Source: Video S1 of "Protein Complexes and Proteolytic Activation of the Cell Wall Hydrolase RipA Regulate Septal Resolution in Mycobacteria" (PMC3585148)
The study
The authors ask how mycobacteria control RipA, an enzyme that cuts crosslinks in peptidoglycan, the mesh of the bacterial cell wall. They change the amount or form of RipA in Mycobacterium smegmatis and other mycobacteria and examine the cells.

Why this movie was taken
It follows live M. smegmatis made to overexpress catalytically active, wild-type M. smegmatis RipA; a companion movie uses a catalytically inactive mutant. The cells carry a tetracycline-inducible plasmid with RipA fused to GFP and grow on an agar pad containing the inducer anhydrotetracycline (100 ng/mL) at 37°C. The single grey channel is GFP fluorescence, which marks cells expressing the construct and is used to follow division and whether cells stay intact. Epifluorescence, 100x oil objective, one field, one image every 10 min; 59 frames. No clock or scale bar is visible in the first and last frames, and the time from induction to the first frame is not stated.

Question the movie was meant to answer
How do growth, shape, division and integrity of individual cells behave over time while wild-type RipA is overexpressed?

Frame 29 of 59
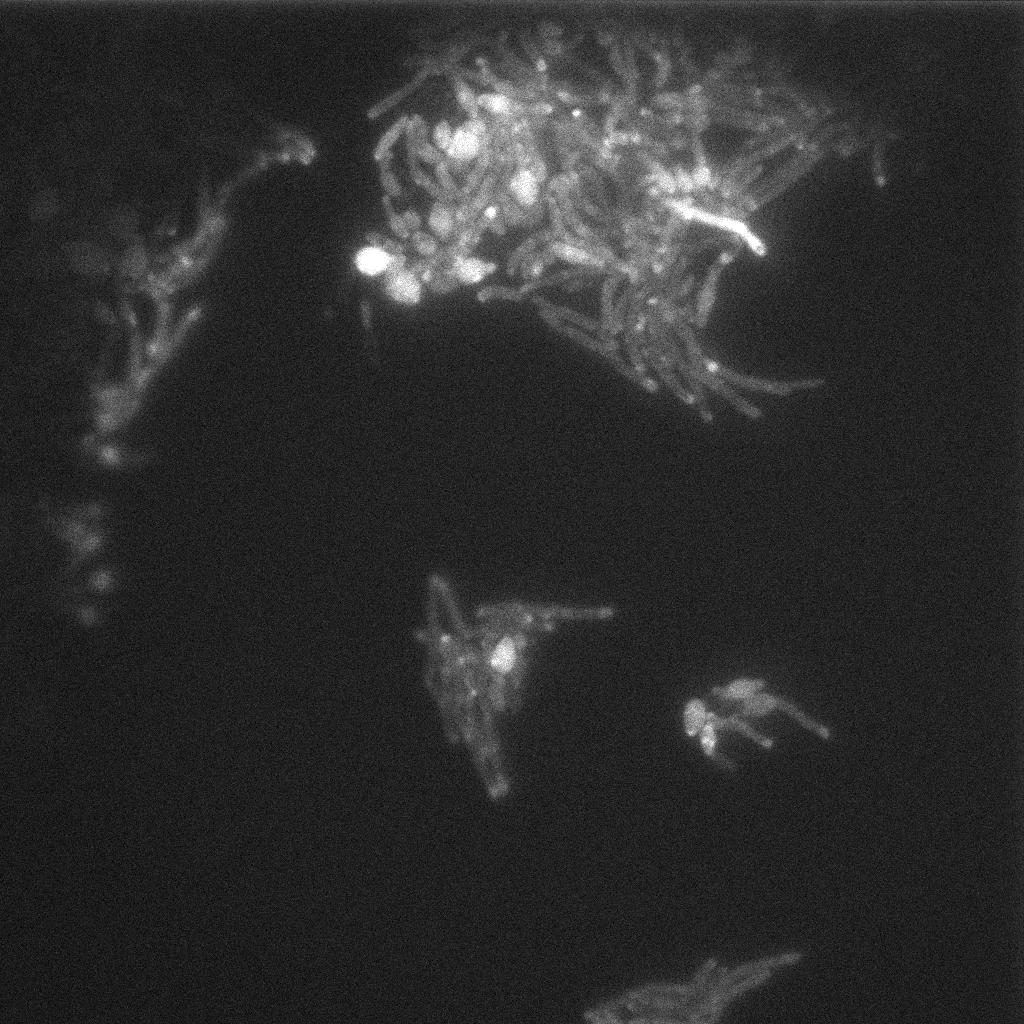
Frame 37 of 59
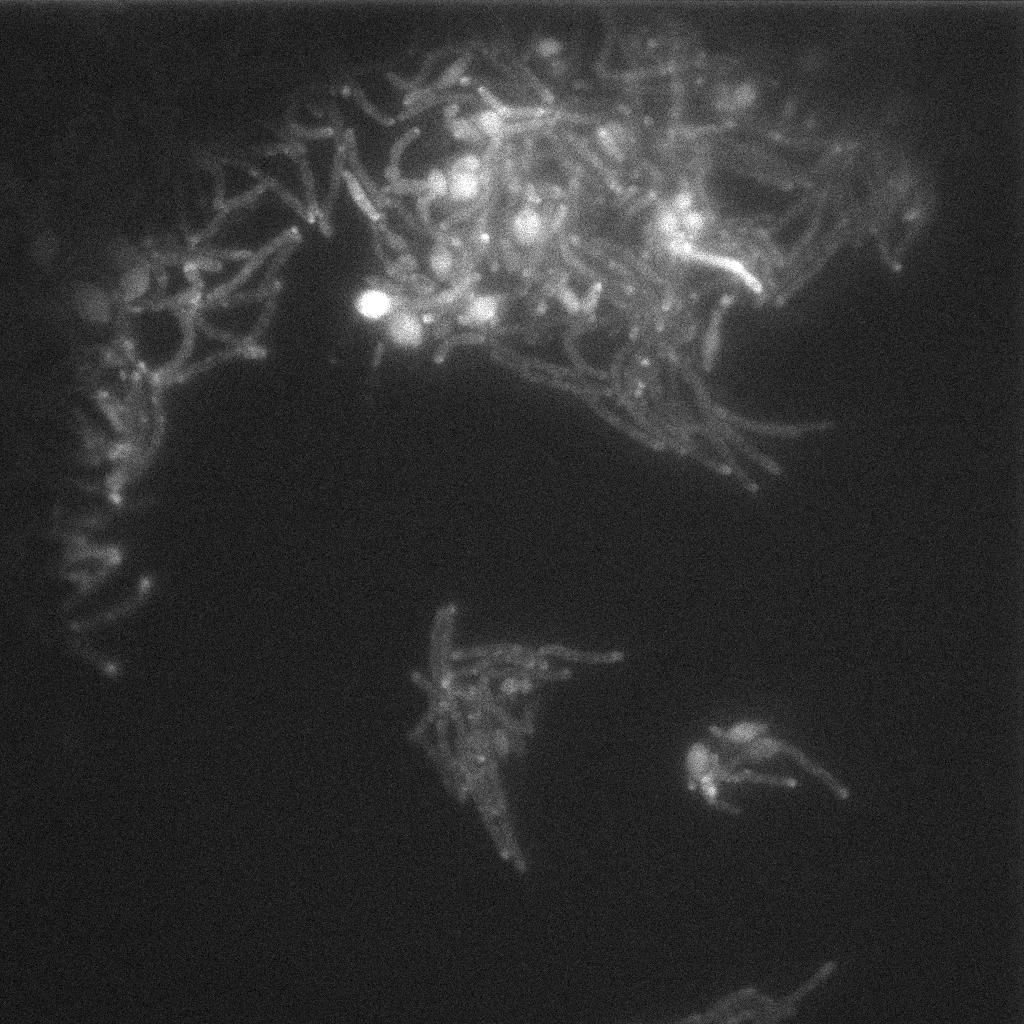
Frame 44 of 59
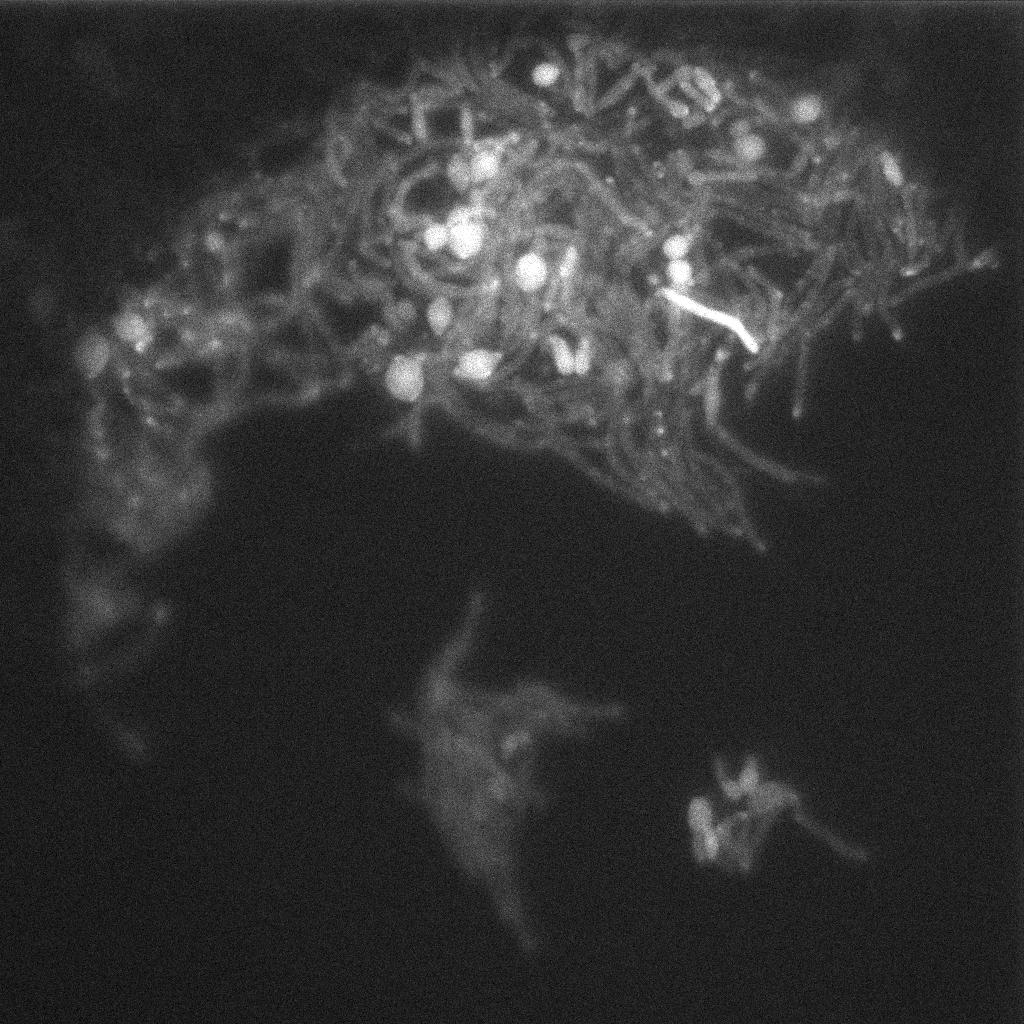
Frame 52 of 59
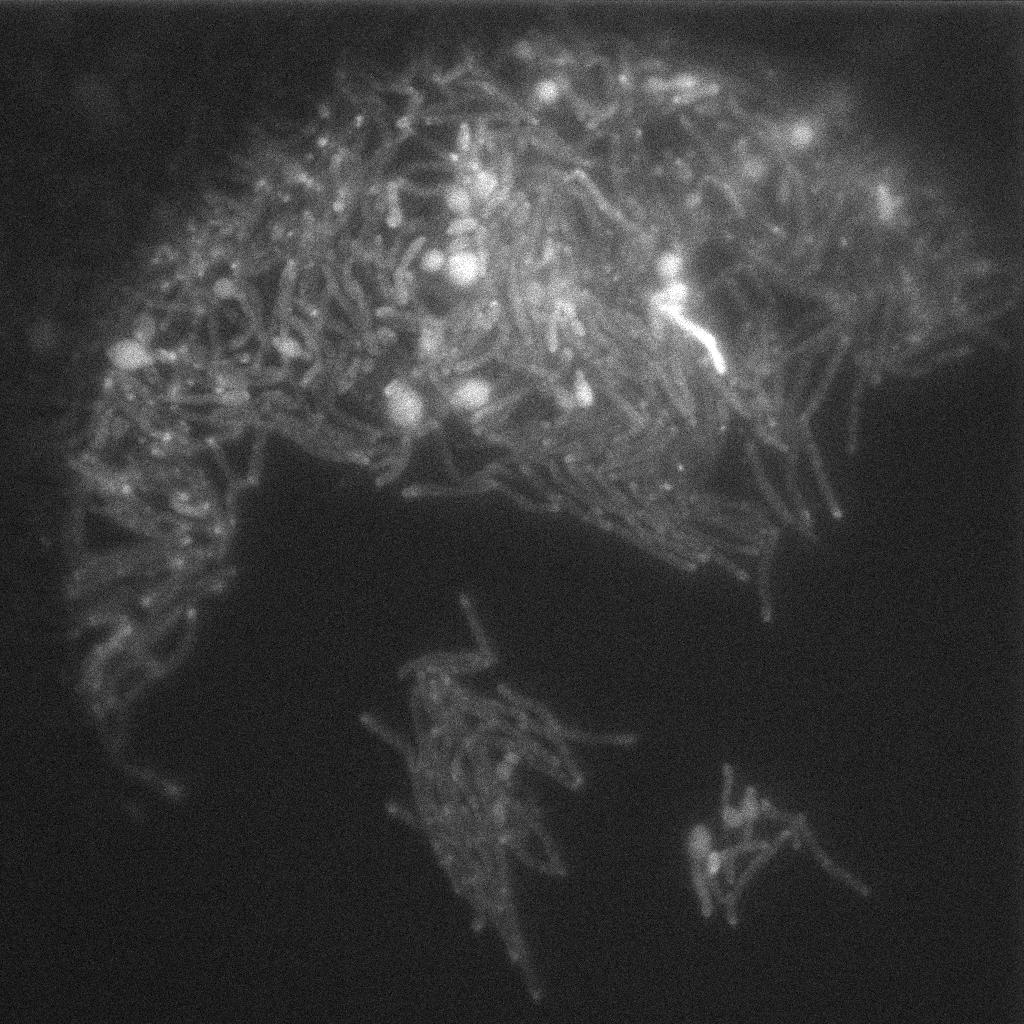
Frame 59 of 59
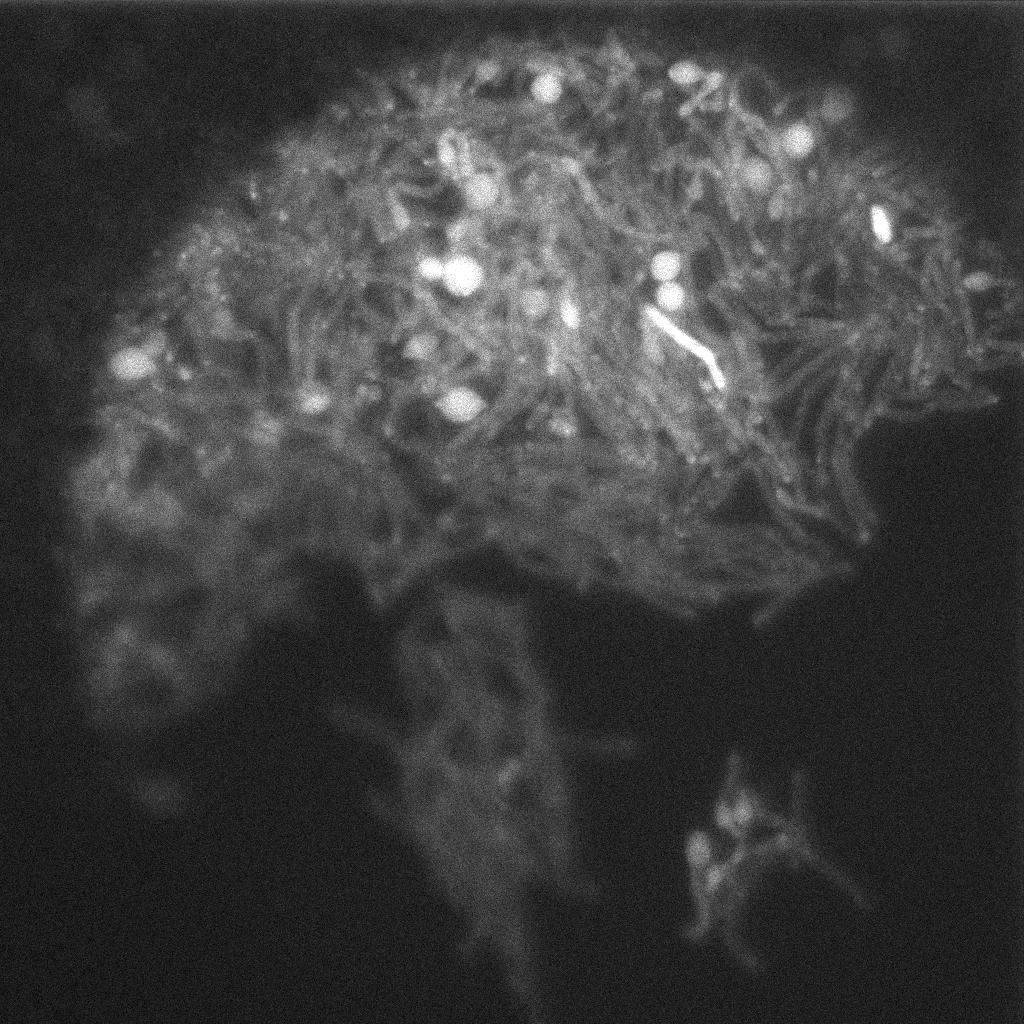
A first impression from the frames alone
A dim round body occupies the lost centre cell's position 50-70 min later. Seen: the round body is bright through frame 50 and not recognisable at frames 52-55. At frames 57 and 59 a dimmer round body lies at almost the same place relative to the neighbouring large-small sphere doublet. Inference: it may be a ghost envelope that kept its outline after a partial leak, a cell that resealed with some GFP left, or a different swollen cell coming into focus. The first two options would mean that abrupt GFP loss is not always complete rupture, which weakens the notes' equation of loss with lysis.

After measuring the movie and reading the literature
Some bursting mycobacteria lose their glow in steps
In a movie of mycobacteria swollen by too much RipA, two of nine cells whose loss was inspected abruptly shrank and kept part of their fluorescence for at least 20 to 60 minutes, and the centre cell in question may be a third.

What cannot be settled comes first. The files hold one GFP channel, with no membrane dye, z-stack or brightfield, so cell identity in a crowded colony and cell integrity are inferred.

M. smegmatis overexpressing RipA swell into spheres, and the authors score lysis as GFP disappearing between frames. The first reader saw a sphere vanish and a dim one at its place 50-70 min later. The dim body is real, but the delay is not: it is present at frame 52, the first frame after the loss, inside the old outline. Diameter falls from about 34 to 20 px and aperture signal from 88 to 17. By 57-58 it is 24-26 px wide and its contrast has risen 1.63-fold, against 1.03-1.21-fold for eight neighbouring bodies, so focus is not the whole cause. A wider aperture shows no rise until 58.

Is it the same cell? Position is weak evidence: 8-28% of random colony positions hold a comparable blob. A second swelling cell in depth would also explain the growth. I give the same cell about 60% and the hidden neighbour 32%.

Other losses help. Of nine inspected in this movie, two are clearly partial. The paper's own Fig 1D cell, at the colony edge, shrinks and dims at frame 41, holds at 42, fades at 43 and is gone at 44, while its neighbour is steady; it tracks back to frame 14 as one body. One of a touching pair loses about half its contrast at 51-52 while its twin is unchanged, and its remnant lasts through 58. Three losses are complete in one interval, one leaving a dark hole; two are ambiguous, the centre among them; two could not be scored. In Video S2, one of two inspected losses shows a dim frame before disappearance, which may be a cell caught mid-lysis. These counts are not rates.

Seen: abrupt shrinkage with partial GFP loss. Untested: turgor loss, leak through a small wound, resealing, or RipA-GFP held by a ghost.

The passages and figures I read (Figures 1 and 5) do not report this. Fig 1D shows 400 and 440 min and so skips the intermediate frames.

The nearest work, PMC8055701, shows leakage and condensation before lysis in antibiotic-treated E. coli and B. subtilis. What is left is a mycobacterial, RipA-driven example in two cells. It does not challenge the paper's conclusion: the Fig 1D cell is still lost, and CFU fall over one hundred fold. It cautions only that GFP loss, in some cells here, is not one all-or-none step.

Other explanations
1) A second swollen cell hidden in depth and uncovered by the burst: about 32% for the centre. For: chance rate 8-28%, and growth from 20 to 25 px with a 1.63-fold brightening is just what a still swelling neighbour would do. Against: near-concentric placement, no second body in earlier frames, and two better placed cells shrink in the same way. Overlap is not strictly excluded for those two either; the Fig 1D cell was saturated from before the drop. 2) The same intact body leaving and re-entering focus: about 3%. Against: it shrank rather than blurred, the wide aperture fell 200 -> 87, and eight neighbours changed by at most 1.21-fold later. 3) Bleaching, display scaling, registration: under 2%; background and neighbours stable. 4) Empty ghost with no GFP: about 3%; the left body lost at 58-59 left a dark hole. A ghost that traps or binds RipA-GFP is within the best explanation. 5) Resealing with new GFP, a subset of the best explanation, about 10-15%: fits the 1.63-fold rise, but so does rival 1, and the flat aperture sum through 57 speaks against a large refill.

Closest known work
Nearest: PMC8055701 (opened, passages). Same: single bacteria first leak and condense, then about 90% lyse minutes to hours later, so damage and final lysis are separate steps. Differs: E. coli and B. subtilis, aminoglycosides and fluoroquinolones; its ampicillin (wall-targeting) cells did not condense. PMC8372035 (opened, passages): beta-lactam bulging, swelling and explosive lysis in E. coli; wall-defect cause is alike, no lasting shrunken GFP body in the passages read. PMC10865782 (opened, passages): phage lambda lysis leaves shape-keeping ghosts; different cause. PMC13484751 (opened, abstract): GFP loss with propidium iodide uptake in phage-infected M. smegmatis; partial loss not mentioned. PMC6737244 (search abstract only): peptide-induced leakage and membrane blebs. Left as new: 2 of 9 inspected losses in RipA-overexpressing M. smegmatis pass through a shrunken, partly bright body. Search was limited to open PubMed Central titles and abstracts.

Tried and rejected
Automatic search for losses: the first version missed the known centre loss and was discarded; the second found it but also many drift hits at 18-19, so the nine losses are those inspected by eye and are not a complete census or a rate. V-left segmentation in a check captured the bright twin and was replaced by a check. Blob-filter chance test with and without bright bodies: weak support only. Going against a simple refill: fixed-aperture sum flat at 16-18 from 52 to 57. Going against partial loss as the rule: 3 of 9 losses are complete in one interval. V-left also brightens 80 -> 104 while its twin goes 149 -> 155, not claimed as recovery. Loss at 35-36: a dim neighbour was already present, left ambiguous. S2 69-70: dim material may be a neighbouring rod.

